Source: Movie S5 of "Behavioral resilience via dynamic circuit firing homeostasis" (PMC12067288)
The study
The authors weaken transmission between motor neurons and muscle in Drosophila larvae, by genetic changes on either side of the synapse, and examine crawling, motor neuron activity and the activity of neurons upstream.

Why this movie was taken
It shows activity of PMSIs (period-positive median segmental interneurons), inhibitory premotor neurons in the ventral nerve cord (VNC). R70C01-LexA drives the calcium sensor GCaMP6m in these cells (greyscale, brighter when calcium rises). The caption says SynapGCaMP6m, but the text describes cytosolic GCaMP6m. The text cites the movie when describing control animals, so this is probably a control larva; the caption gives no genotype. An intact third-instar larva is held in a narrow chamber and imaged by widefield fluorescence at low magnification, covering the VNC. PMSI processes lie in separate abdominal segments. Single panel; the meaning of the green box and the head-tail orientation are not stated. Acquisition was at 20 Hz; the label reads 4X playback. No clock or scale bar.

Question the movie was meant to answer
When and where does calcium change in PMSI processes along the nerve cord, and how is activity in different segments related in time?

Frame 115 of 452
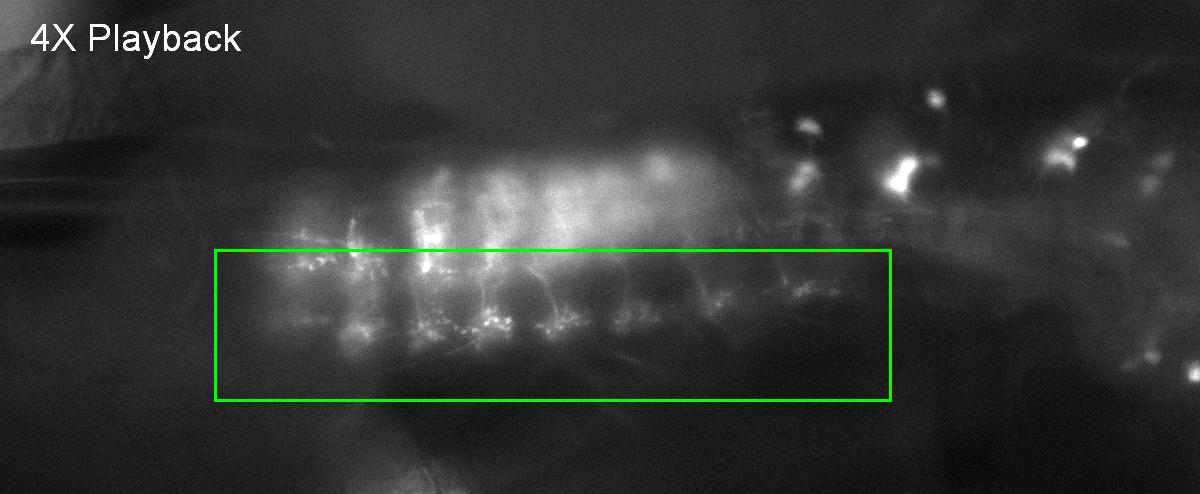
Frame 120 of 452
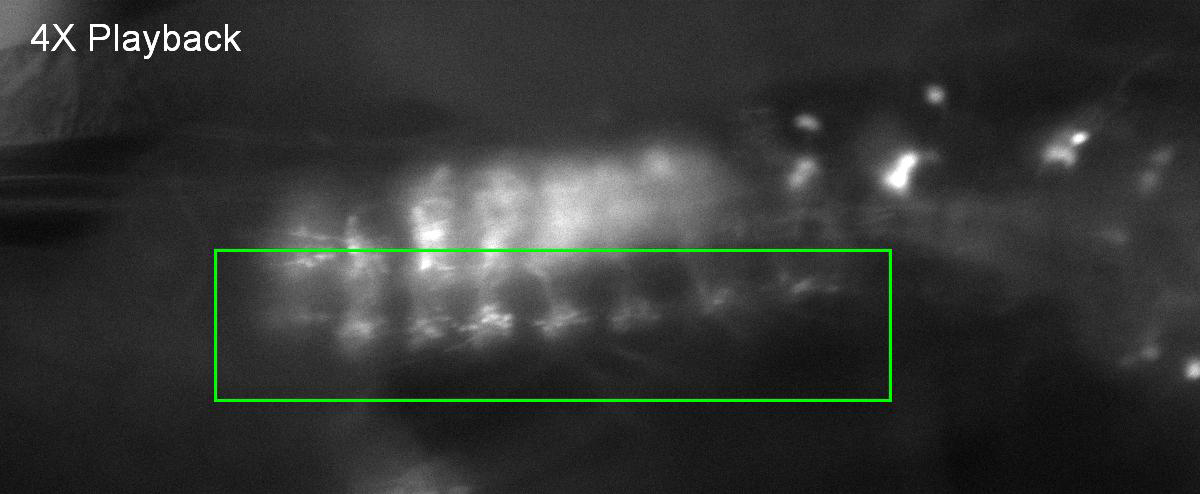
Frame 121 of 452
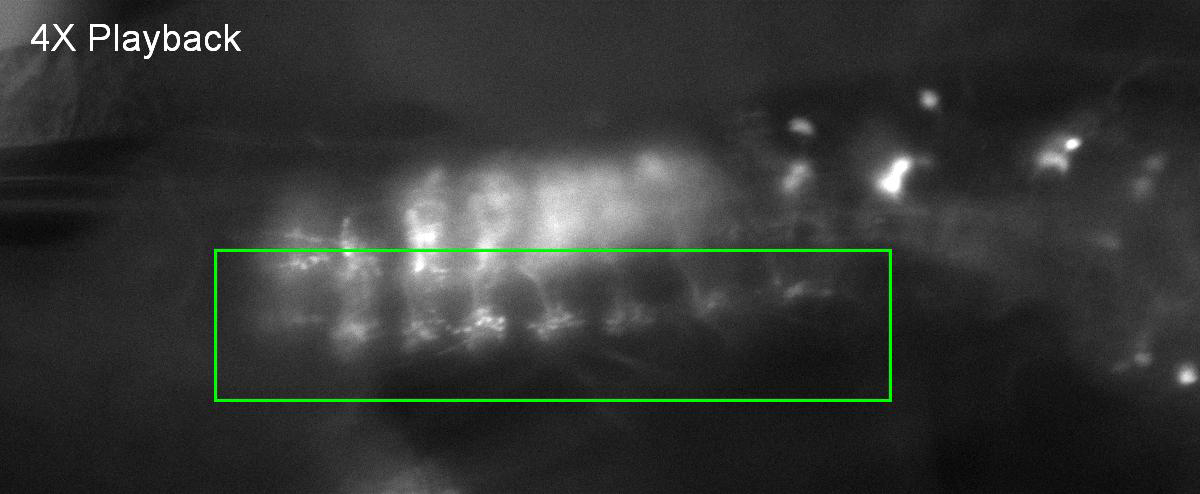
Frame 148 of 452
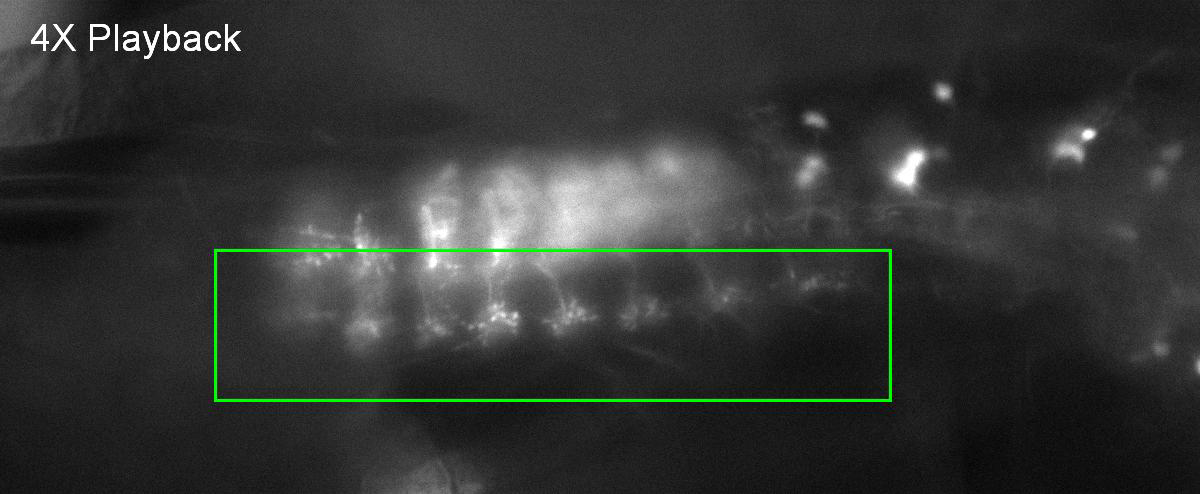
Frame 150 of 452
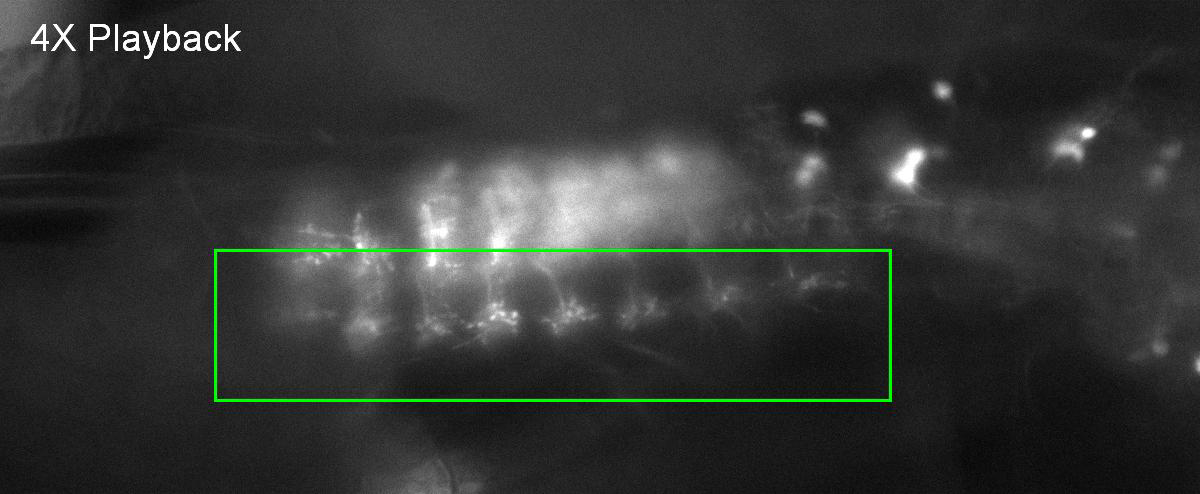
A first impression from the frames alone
Third segment's PMSI calcium holds a plateau and falls only after the fourth segment catches up. Seen: the third arbor's varicosities lead from about frame 92 and stay nearly level through frames 116-215, while the fourth rises slowly to match them. From about frame 232 the third falls as the fourth pulls clear. At 20 Hz this is about 6 s, against about 2.4 s for the second segment's turn. Established: a cytosolic GCaMP6m transient normally decays in about a second or less, so the plateau implies continued calcium entry. Inference: the wave may be held at one segment until a condition in the next is met, such as sufficient drive or proprioceptive confirmation of contraction. A held wave would keep inhibition on in one segment and could reveal a checkpoint in the motor programme. Slow isometric effort in the narrow chamber is a simpler alternative.

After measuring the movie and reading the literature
A slow crawling wave lingers mid-cord
In one restrained fly larva, a single wave of activity in inhibitory nerve-cord cells lingered at one body segment until activity in the next had risen, but its duration is ordinary for this preparation and nothing shows that the next segment controls the release.

PMSIs are inhibitory cells that fire segment by segment as a crawling wave passes. This movie holds one wave, moving left to right; the brain-like lobe lies to the right, so I infer posterior to anterior. The first reader saw the third arbor stay bright and fade only after the fourth caught up.

The pixels agree. After registration and background removal, arbor 3 stays above 80% of its peak from frame 97 to 222. It is nearly level over frames 116-215, declining 6-9%, while arbor 4 rises 28-36%. Three of four arbor-3 puncta agree, with no saturation in sampled frames. Arbor 2, measured identically, holds for 37 frames and falls fast, so sensor decay is not the reason.

The tests that would decide the cause are missing: many PMSI waves, muscle length, and silenced proprioceptors. S2 and S3 show muscle-side signals. So a checkpoint is untested beyond this wave.

Within it, I compared two rules. At an 80% threshold in the four pairs not cut by the movie ends, the next arbor's level at release varies less (CV 0.16-0.21) than hold time (0.50-0.51). Swapping hold times between arbors matched that in 2-3 of 24 orders: suggestive, not decisive. At 90% contrast the result reverses, and arbor 2 releases at 0.45 against 0.66-0.76 for arbors 3-5. A wave whose overlap scales with local speed would do the same without any gate.

Ordinary slow transit is therefore the better reading. Holds are graded (37, 125, 85, 56, 53 frames for arbors 2-6), and arbors 4 and 5 start rising while arbor 3 is on. SI Fig. S5 shows control bouts near 16 s and delays near 6 s, widely spread; at 20 Hz arbor 3's half-height width is 8-9 s. Fig. 6C has broad and double-peaked control bouts. Against an entirely routine wave, durations here differ over threefold although the text calls bouts uniform. If the movie had been thinned fourfold, the hold would be at the edge of the published range; S5's frame interval is unchecked.

The tissue also jerks by 6-19 pixels at seven times between frames 119 and 291, being still before frame 80. This fits struggling, but calcium does not step with the jerks more than between them.

Uneven transit between segments, a chain coupling one segment's end to the next one's start and 'mission accomplished' feedback are known. What is left as new is one wave's unequal holds, with cause unknown.

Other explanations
1. Release set by the next segment, or by proprioceptive confirmation (about 10%). Missing tests first: many waves, simultaneous muscle length, and silenced proprioceptors; none can be run here. For: at the 80% threshold in the 4 pairs not cut by the movie ends, next-arbor level varies less (CV 0.21 contrast, 0.16 mean) than hold time (CV 0.51, 0.50). Swapping hold times among arbors gave equal or tighter levels in 3 of 24 (contrast) and 2 of 24 (mean) orders, so suggestive only. Against: at the 90% contrast threshold the order reverses (level CV 0.47, hold CV 0.22); arbor 2 releases at 0.45 while 3-5 release at 0.66-0.76; a travelling wave whose overlap scales with local speed would give steady levels with no gate.
2. Pause from a competing head or body action, seen as the jerks (about 7%; could coexist with the main reading). For: jerks start once arbor 3 is high. Against: they persist to frame 291, after its fall; arbors 4 and 5 rise about as much between jerks as at them.
3. Slow sensor decay (about 2%). Against: arbor 2 falls from 80% to 50% in 9 frames.
4. Focus, drift, saturation or neighbour glow (about 1%). Against: three measures agree.

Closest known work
Nearest: PMC12067288 (source, opened). Same cells, preparation and movie; plots bouts and delays of this size. Left as new: unequal hold times within one wave (37-125 frames), and a suggestive steadier release level. 
PMC4559423 (passages opened): isolated CNS; motor neuron travel times scale with wave duration at segment-specific slopes and PMSIs lag motor neurons by about 0.5 neuromere; uneven transit is thus known. No PMSI hold in passages read.
PMC4829418 (passages opened): excitatory-inhibitory chain linking one segment's end to the next one's start, with stretch-receptor input; PMSI types A02d and A02j connect to it.
PMC3616270 (passages opened): model with inhibition that ends activity in the previous segment, and sensory feedback that speeds waves.
PMC6624193 (passages opened): 'mission accomplished' proprioceptive idea.
PMC3247229 (passages opened): silencing sensory feedback slows peristalsis.
PMC4637366 (passages opened): isolated-cord waves about 10 times slower than crawling.
PMC12088524 (passages opened): motor programme variability and a model with plateau-like potentials.
The original PMSI paper (Kohsaka 2014) was not returned by search and was not read.

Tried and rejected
Repeated frames: none. Drift and background: plateau survives registration, local contrast and background subtraction. Saturation: none in arbor 3 in sampled frames; a few pixels (under 0.2%) in arbor 4 at frames 240 and 260. Jerk-locked steps: arbors 4 and 5 rise about as much between jerks. Fixed hold time within this wave: not met at 80% (37-125 frames), but at 90% contrast the holds are closer (29, 48, 34, 39). Swap test of next-segment control: 3 of 24 and 2 of 24 orders, not decisive, and it does not exclude a wave that simply scales with local speed. Arbor 6 to 7 and arbor 1 to 2 pairs were left out of the test because the movie cuts them. Positive control: the same code finds arbor 2's brief peak (37 frames). Checks failed for software reasons.

